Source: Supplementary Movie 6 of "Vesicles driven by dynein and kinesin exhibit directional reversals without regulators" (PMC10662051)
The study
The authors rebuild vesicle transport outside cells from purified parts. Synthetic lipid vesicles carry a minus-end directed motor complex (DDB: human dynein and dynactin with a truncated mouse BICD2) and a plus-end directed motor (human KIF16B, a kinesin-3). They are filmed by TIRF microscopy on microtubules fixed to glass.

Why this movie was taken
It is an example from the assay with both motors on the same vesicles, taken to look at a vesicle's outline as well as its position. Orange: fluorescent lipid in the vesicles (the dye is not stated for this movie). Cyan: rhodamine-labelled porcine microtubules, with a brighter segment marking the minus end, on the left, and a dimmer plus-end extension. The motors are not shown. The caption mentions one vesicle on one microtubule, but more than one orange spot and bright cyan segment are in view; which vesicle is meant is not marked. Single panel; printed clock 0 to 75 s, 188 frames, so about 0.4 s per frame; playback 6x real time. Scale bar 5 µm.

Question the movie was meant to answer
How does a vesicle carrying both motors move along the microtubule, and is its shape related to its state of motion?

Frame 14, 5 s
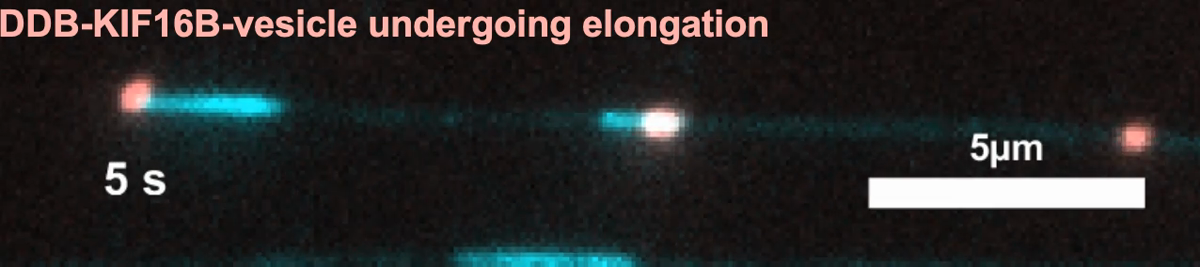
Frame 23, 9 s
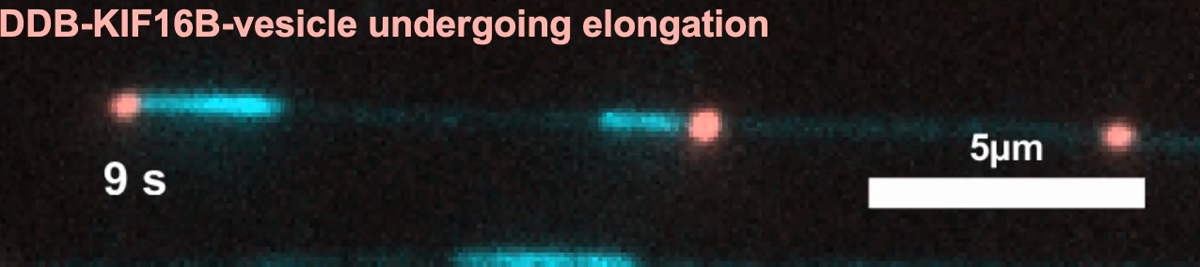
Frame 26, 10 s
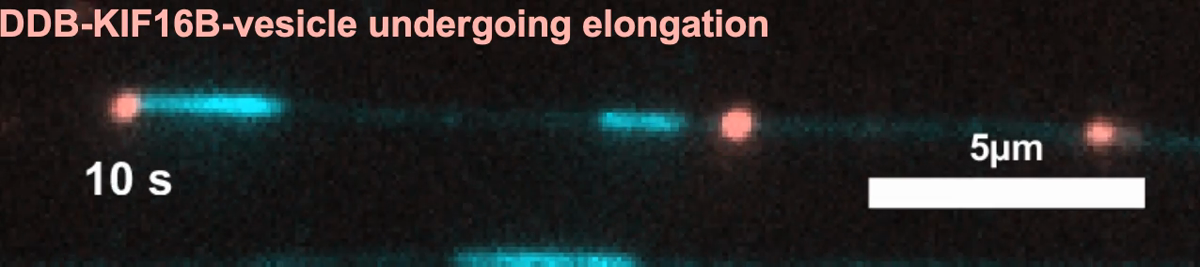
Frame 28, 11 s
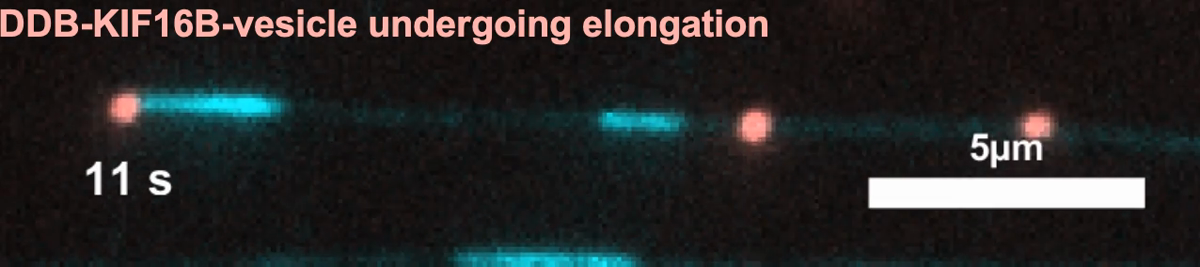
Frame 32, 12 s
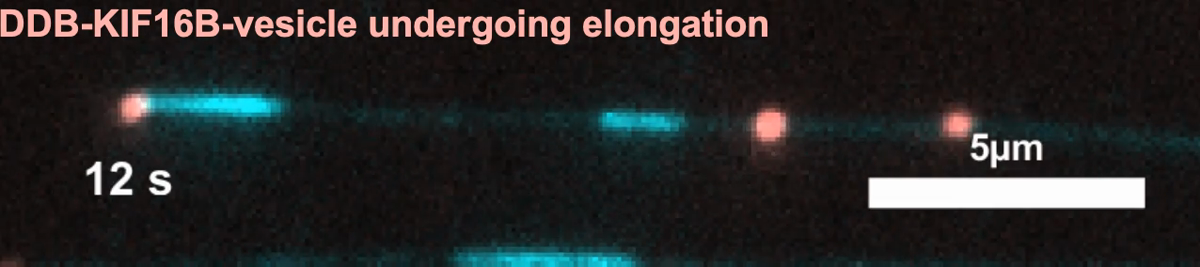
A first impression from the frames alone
One vesicle stalls at nearly the same track site on two passes a minute apart, longer both times. Frames: on its first minus-end approach (4-7 s) the vesicle nearly stops and lengthens on the bright segment. After reversing, wandering and returning, it slows again at about 62-63 s at what looks like the same spot, within roughly 0.1 µm, and lengthens slightly again. Inference: a local lattice defect, surface contact or bound dead motor may set where the vesicle gets stuck. The stretch would then be a pull against a track-linked anchor, not purely a chance balance of two teams. The notes treat the two stalls as unrelated. The small vesicle crossed this region around 17 s, apparently without a long stop, so any site effect would depend on the vesicle. Two visits could still be coincidence.

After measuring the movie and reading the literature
Vesicle stalls twice at one spot, probably coincidence
One vesicle carrying opposing motors slowed and stretched slightly at the same place on its track on both of its two approaches, about 55 seconds apart, but another vesicle ran straight through and a match this close could arise by chance in roughly 7-33% of such returns, so a fixed trap on the track is not shown.

What is missing comes first: whether something fixed to the track causes the stalls cannot be tested here. That needs many large vesicles crossing this microtubule, or labelled motors, and neither is in the files. The tests that could be run are mostly negative and none is decisive.

A vesicle carrying dynein-dynactin-BICD2 and KIF16B approaches the minus end, stalls, runs back, lingers for about 45 s, and returns. The first reader noticed that it slows on the return where it first stalled, stretched both times.

The observation holds for 2 of 2 minus-directed approaches by this one vesicle. Mean positions are 12.096 and 12.084 µm, with microtubule drift of about 10 nm at most. The spot's long-to-short ratio is 1.31 and 1.23, against 1.10-1.11 when running, and it is round when running over the same bright segment. The episodes are unequal: the first is a stall of about 4 s ending in reversal, the second a creep over 0.14 µm lasting 1-2 s.

The interpretation is not supported. A pause on the return falls on or near the earlier one by chance in 6.5-33% of cases, depending on the pause threshold. A smaller vesicle crossed without stopping. The large one was equally stretched at three other places and before both visits, so stretch does not need this site. In Movie 3 pauses of different tracks coincide no more than chance (2 pairs, 4.3 expected; 30 with planted sites).

Some results go the other way. Of three scored return pauses only this one was stretched. My first test of Movie 5 missed events; relinked, it shows two vesicles slowing at 24.5-24.7 µm about 35 s apart. Four other vesicles crossed there freely, and the overall excess is not significant (3 pairs, 1.35 expected, p = 0.15). The site also lies near the end of a bright segment, and many-kinesin cargoes are known to pause at lattice defects. I therefore keep a track feature at about 23%.

The paper plots this vesicle in Fig. 4c,d. By matching traces, it starts as the first stall ends and includes the second as a short pause with a second rise in elongation. The authors read elongated pauses as tug-of-war and do not analyse track position.

I judge this a real coincidence in space, most likely with an ordinary cause. The untrimmed recording, showing further crossings of 12.1 µm, would be the quickest check.

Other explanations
A. A track feature in or at the edge of the bright segment (seed/extension junction, overlap of two microtubules, lattice defect) that stalls a large, many-motor vesicle, about 23%. For: within half a micrometre of the segment's right end; on visit 1 the right edge of the spot stayed within about 0.08 µm while the left advanced about 0.1 µm; many-kinesin cargoes pause at defects; the Movie 5 look-alike. Against: on visit 2 both edges creep left; no step in the cyan profile at the site (contaminated by vesicle light); the small vesicle ignored it; n = 2.
B. A bound dead motor or surface contact acting as a fixed anchor for about 50 s, about 8%. Not imaged. The small vesicle passed. Inactive motors carried on the vesicle, which the paper models, would not mark a site.
C. Optical artefact (drift, colour overlap, blur, second vesicle), about 4%. Against: checks.

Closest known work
PMC10662051 (source, opened): same vesicle, the second episode and the end of the first plotted; does not consider track position.
PMC5347089 (passages opened), nearest for the mechanism: cites the group's earlier result that cargoes with many kinesins (about 8) pause at microtubule defects; single kinesins fall off but do not pause preferentially. Same: site-dependent pausing that depends on motor number. Differs: kinesin-1 only, no dynein, no vesicle stretch. Left as new, if real: stretch during a site-linked stall on a two-motor vesicle; not established here.
PMC7873188 (abstract only): synaptic vesicle precursors pause at microtubule ends.
PMC12937800 (abstract only): pauses as motor-engaged states.

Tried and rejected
Drift, colour overlap, blur: rejected. Two other vesicles near 20 µm in this movie looked like a shared site, but paused at 20.45-20.63 and 20.08-20.28 µm with different later stops. Main-movie pair test, p = 0.04: its two 'tracks' are this vesicle broken by the tracker, so it restates the chosen pair.
CORRECTED: my first Movie 5 test (0 pairs) missed pauses because tracks were fragmented. With tracks linked by hand-placed anchors (replacing the partly mis-linked a check tracks), there are 17 pauses in 6 vesicles and 3 pairs within 0.1 µm, 1.35 expected, p = 0.15; at 0.15 and 0.25 µm p = 0.32 and 0.65. That null draws positions uniformly over each track's range and is rough. The immobile-spot drift check for Movie 5 failed (readings disturbed or missing). Movie 3 uses fragmented tracks too, and its column-median subtraction would hide a persistently occupied site, so its negative is moderate. Movie 3 occupancy map: no clear peak at the seed edge. Fixed-edge anchor test: suggestive on visit 1, not on visit 2.

